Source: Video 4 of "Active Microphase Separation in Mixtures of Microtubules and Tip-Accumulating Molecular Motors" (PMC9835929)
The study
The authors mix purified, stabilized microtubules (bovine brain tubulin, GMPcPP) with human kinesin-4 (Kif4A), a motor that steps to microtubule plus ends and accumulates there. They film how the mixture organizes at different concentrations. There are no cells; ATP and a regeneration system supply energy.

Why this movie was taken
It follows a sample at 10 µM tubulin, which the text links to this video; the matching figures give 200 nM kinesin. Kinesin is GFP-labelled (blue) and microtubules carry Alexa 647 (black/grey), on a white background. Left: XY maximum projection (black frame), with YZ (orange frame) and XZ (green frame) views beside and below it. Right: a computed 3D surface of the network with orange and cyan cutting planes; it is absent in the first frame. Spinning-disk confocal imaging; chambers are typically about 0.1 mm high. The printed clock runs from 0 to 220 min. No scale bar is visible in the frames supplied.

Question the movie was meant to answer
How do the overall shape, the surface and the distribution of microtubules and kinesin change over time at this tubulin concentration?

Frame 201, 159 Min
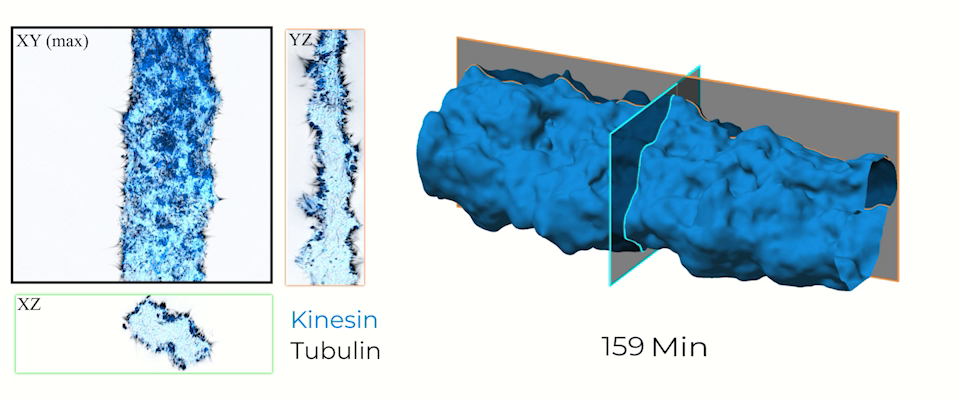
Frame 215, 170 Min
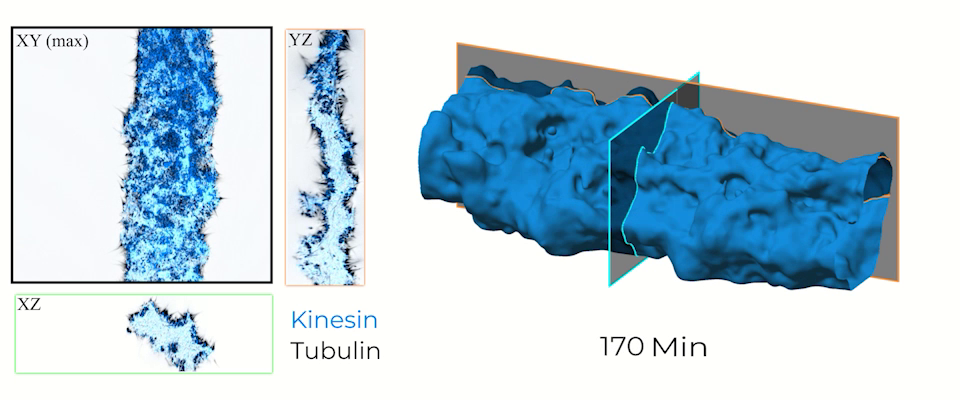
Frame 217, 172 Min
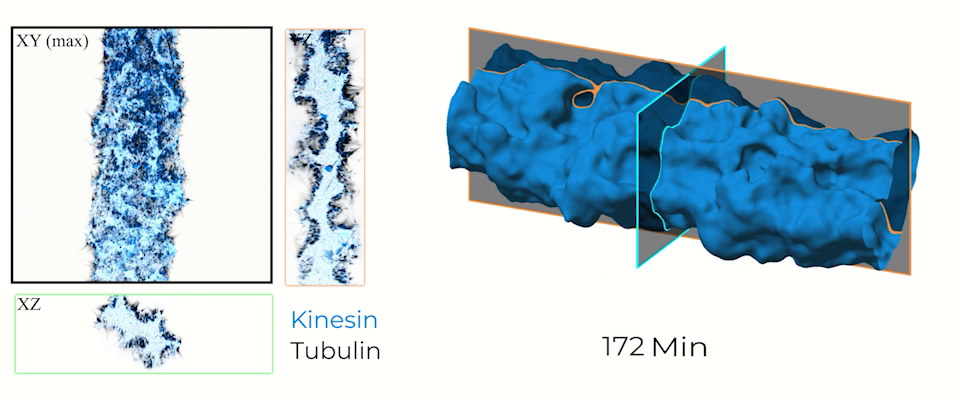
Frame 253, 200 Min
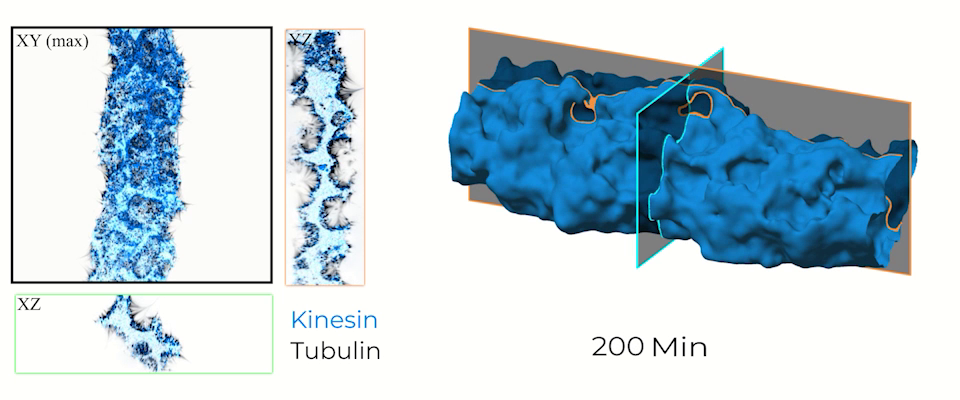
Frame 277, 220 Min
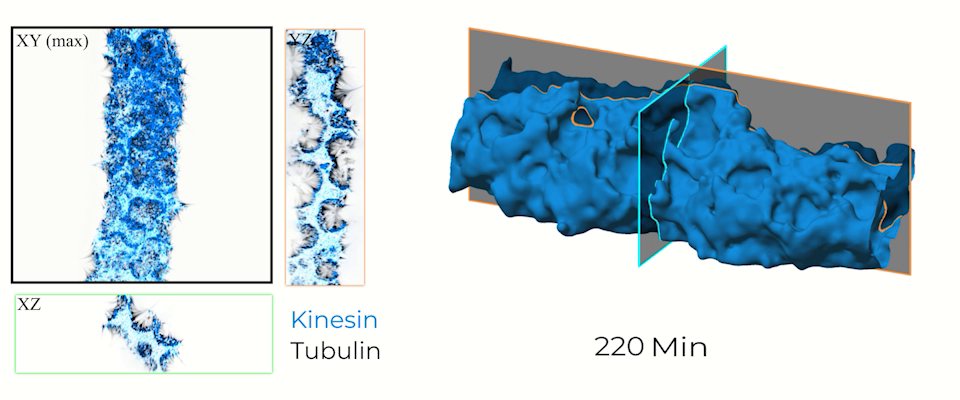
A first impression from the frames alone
The kinesin interior becomes a thin winding wall with pockets staggered on alternate sides, giving a foam-like architecture. Frames: scallops on both faces deepen into rounded, microtubule-lined pockets. Those on one side tend to sit opposite walls on the other, so the kinesin strip becomes sinuous, and kinesin-bordered compartments appear in the projection. Established: Kif4A accumulates at plus ends. Inference: a kinesin layer with filaments splayed from both faces is bilayer-like, and reaching that thin state from a thick body requires infolding. The staggering suggests pockets on the two faces interact, or that the wall bends as one sheet, rather than each face pitting independently.

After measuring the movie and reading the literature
Pocketed kinesin body: known; alternating pockets unproven
A shrinking gel of microtubules and motor proteins becomes pitted with rounded, microtubule-lined pockets, as its authors report, but the idea that pockets on the two faces alternate rests on one sample and is suggestive rather than clearly beyond chance.

What could not be tested comes first. Whether pockets on opposite faces truly avoid each other needs raw 3D stacks and more than one sample. This movie offers one sample, one lengthwise slice and one cross slice.

As the 10 uM gel finishes contracting, its motor-rich body becomes pitted. Both faces carry rounded hollows lined by microtubules, with kinesin behind them. This is seen in 1 of 1 movie at this concentration and in the paper's own sections (Figs 4e and 5b). The paper describes it: a kinesin monolayer envelops the gel and invaginates into hemispherical cavities.

The thin wall is only local. Over frames 217-277 the median kinesin width stays at about 21 px while the narrowest neck falls from 9 to 4 px, and width varies about fourfold along the body. Comparison with earlier frames is unsafe, because the field jumps at frame 217 and the face profiles stop matching.

The alternation is suggestive. In the lengthwise slice the faces are positively correlated, but a single test on the time-median shape gives r=0.34-0.52 with two-sided p of 0.10-0.28 over eight thresholds. Only a few pockets fit in the slice, equal to 13-16 independent points. Frame-by-frame tests reached p<0.05 in 10 of 27 cases, mostly at one threshold. The measure does detect real bending: a synthetic bend gives 0.82.

Some measurements favour the first reader. At frame 277 r is 0.58, above its chance limit of 0.48. The rotated cross slice gives 0.62-0.79 at frames 217 and 237, though this vanishes later, when the mask fills in a closed pocket. Others oppose: later changes of the two faces are weakly shared (0.19-0.34), pocket phases are mixed, and some Fig. 4e cavities look directly opposed (by eye).

Two causes remain. Pockets may form separately, with head-on pairs excluded because they would break through a narrow body; shifted pairings without break-through match the observed value about 13-15% of the time at frames 217-249. Or the faces may interact. I favour the first, as inference, at about 65%. The slice cannot decide.

Whole-sheet buckling is known in contracting actomyosin gels of uniform thickness (PMC6018151), unlike this uneven body. The paper reserves foam and bilayer zippering for higher tubulin. It computed surface correlations on one side at a time, so the cross-face question is all that is left as new.

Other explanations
1. Faces interact or the wall bends as one sheet (about 20%). For: the values just listed; midline variation 6-8 px exceeds half-width variation of about 4 px. Against: YZ single test p=0.10-0.28; later changes of the two faces correlate only 0.19, or 0.34 detrended; middle third negative in 3 of 4 frames; pocket phases mixed (0.07, 0.94, 0.72; 0.19, 0.49, 0.39, 0.73); some Fig. 4e cavities on the two edges look directly opposed, by eye and across a wider section.
2. Slice geometry produces the apparent face correlation (about 10%); it also probably adds to the apparent narrowing before frame 217. For: 36-42 degree tilt, drift, jump. Against: rotated XZ at 217 and 237 also positive.
3. Completed bilayer or foam (about 5%). Against: median interior several times the kinesin sheet of Fig. 2f; the paper puts 10 uM in contracting gels. Necks may be local precursors of the zippering in Fig. 6e at 40 uM, untested.
4. Display artefact for the pockets: rejected; persistent over 60 frames and in published sections.

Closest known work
PMC9835929 (opened; source, nearest): same pockets, monolayer, zippering and foam. Left as new: only the unproven offset between pockets on opposite faces. PMC6018151 (opened at passages): contracting actomyosin sheets buckle as a whole, with uniform thickness 23.5 um and wavelength 196 um; here width is uneven and pockets are separate. PMC6616649 and PMC6200392 (openings only): KIF4A/PRC1 bundles, no surfaces or pockets. Six searches found no report of staggered pockets.

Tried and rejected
Preferred wall thickness and thinning median: not found. Pocket phase: too few pockets. Per-frame p values: depend on threshold, replaced by one time-median test. XZ after frame 237: closed pocket filled by the mask. Simulation parameters are mine, not fitted. Figure sections judged by eye. Video 3 request failed. Corrected from my first draft: the 3.8 and 6.9 px shifts are mostly drift, not inward movement of both faces, and the threshold-32 results favouring the first reader had been left out.

